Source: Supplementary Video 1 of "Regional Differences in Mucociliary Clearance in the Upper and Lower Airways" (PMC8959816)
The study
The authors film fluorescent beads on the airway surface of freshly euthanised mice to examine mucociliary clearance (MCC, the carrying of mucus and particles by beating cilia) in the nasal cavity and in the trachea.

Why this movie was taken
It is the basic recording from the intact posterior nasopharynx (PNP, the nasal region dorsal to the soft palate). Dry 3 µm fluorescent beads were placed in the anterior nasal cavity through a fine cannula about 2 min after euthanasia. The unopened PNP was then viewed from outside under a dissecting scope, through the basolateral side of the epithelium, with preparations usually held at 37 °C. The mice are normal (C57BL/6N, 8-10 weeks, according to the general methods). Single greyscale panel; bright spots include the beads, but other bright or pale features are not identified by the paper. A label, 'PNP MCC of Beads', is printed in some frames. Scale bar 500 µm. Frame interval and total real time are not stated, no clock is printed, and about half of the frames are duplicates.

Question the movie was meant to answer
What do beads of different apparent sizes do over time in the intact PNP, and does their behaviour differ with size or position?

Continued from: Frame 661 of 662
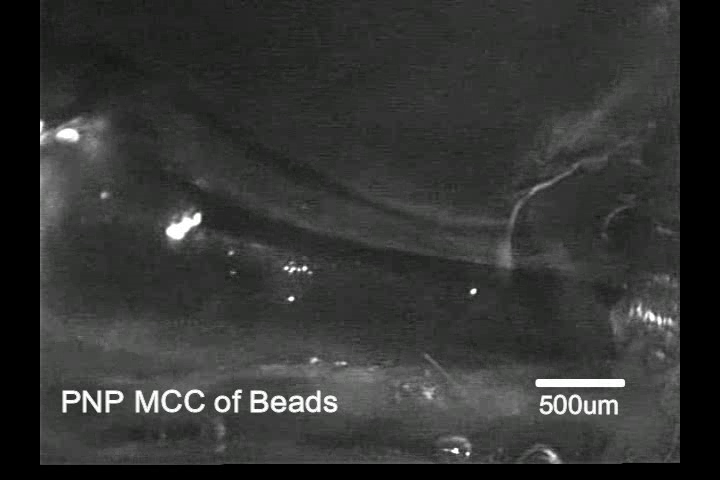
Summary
In airways generally, beating cilia propel mucus and whatever it traps. The intact posterior nasopharynx kept carrying bead-like material one way, probably toward the throat, through all 662 frames after death, while the lower tissue stayed still and the upper tissue settled by only about 30 µm. Bead transport in the mouse trachea is also unchanged just after euthanasia [PMC6170422]. The ragged raft travelled about 1.5 mm, easing from about 3.8 to 1 µm per frame, and the lone spot about 0.65 mm, from about 1.4 to 0.6. The large bright mass, farthest downstream, also moved: about 140 µm by frame 283 (0.5 µm per frame), leaving view by about 505; the smaller bright patch beside it stayed fixed. New cargo appeared upstream around frames 85-95 (pair and compact particle), 125-150 (row) and 515 (single speck), moving at about 4-5 µm per frame, then slowed. Weaker ciliary drive or heavier mucus or bead load downstream probably graded the speeds and bunched the cargo; heavy bead loading slows clearance in the mouse trachea [PMC6170422]. Cilia and mucus were not seen directly.

Only per-frame rates are possible, since real time is unknown and duplicate frames affect short intervals.

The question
Particles of every apparent size moved the same way and slowed downstream, and position predicted speed better than size. On shared stretches the pair of small specks stayed within about 15% of the raft: about 3.7 versus 3.5-3.9 µm per frame (frames 241-283 versus about 35-75) and 2.8 versus 2.8-3.0 (frames 405-451 versus about 190-235). The raft reached the lone spot's starting place at about the spot's early speed (1.3-1.4, around frame 560), and the spot ended about as slow as the mass had been near there.

Position along the duct is not the whole rule. The row drew level with the compact particle beside it after trailing by about 110 µm, and the faint speck, in an upper lane, made about 0.9 where the lone spot had made 1.4. The last speck was about a fifth slower than the pair had been in nearly the same lane, so modest rundown is possible. In the same study's opened nasopharynx, bead speed varied across the duct but little along most of its length, so the fourfold fall here may partly reflect this duct's curvature or local load.

This is a partial answer. It shows no strong size effect, but there were few particles, their lanes differed, apparent size includes glare, and single 3 µm beads were not resolved. In pig trachea, solid 102 µm particles do clear more slowly than 6 µm ones [PMC13345036, preprint]; a raft of beads held in mucus need not behave like one large particle.

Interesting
1. The pair spread sideways from about 55 to 110 µm (frames 125-661) while slowing, its two specks staying level. The mucus may widen as it slows, so the pair is not rigidly bound; diverging ciliary directions could do the same. Moderately sure of the spreading, unsure of the cause. Test: map dense bead fields and ciliary beat direction in an opened duct.

2. The raft shortened from about 320 to 250 µm by frame 323, then turned to about 34° by frame 505 with its rear toward the upper margin. Mucus may be compressed and then sheared by slower upper lanes, or the duct may curve. Sure of the change, unsure of the cause. Test: image labelled mucus and beads in three dimensions.

3. Cargo arrived in separate groups (around frames 85-95, 125-150, 515). Upstream mucus may release it intermittently, or bead deposition was patchy. Low confidence, with few arrivals. Test: supply beads continuously, film the upstream entrance with known timing, and repeat across mice.

4. Two diffuse glows crept downstream along the upper tissue band (from about frame 241 and 405), at 0.7-1.6 µm per frame. They may be out-of-focus cargo or scattered bead light. Low confidence in their identity. Test: focus through the depth of the duct.

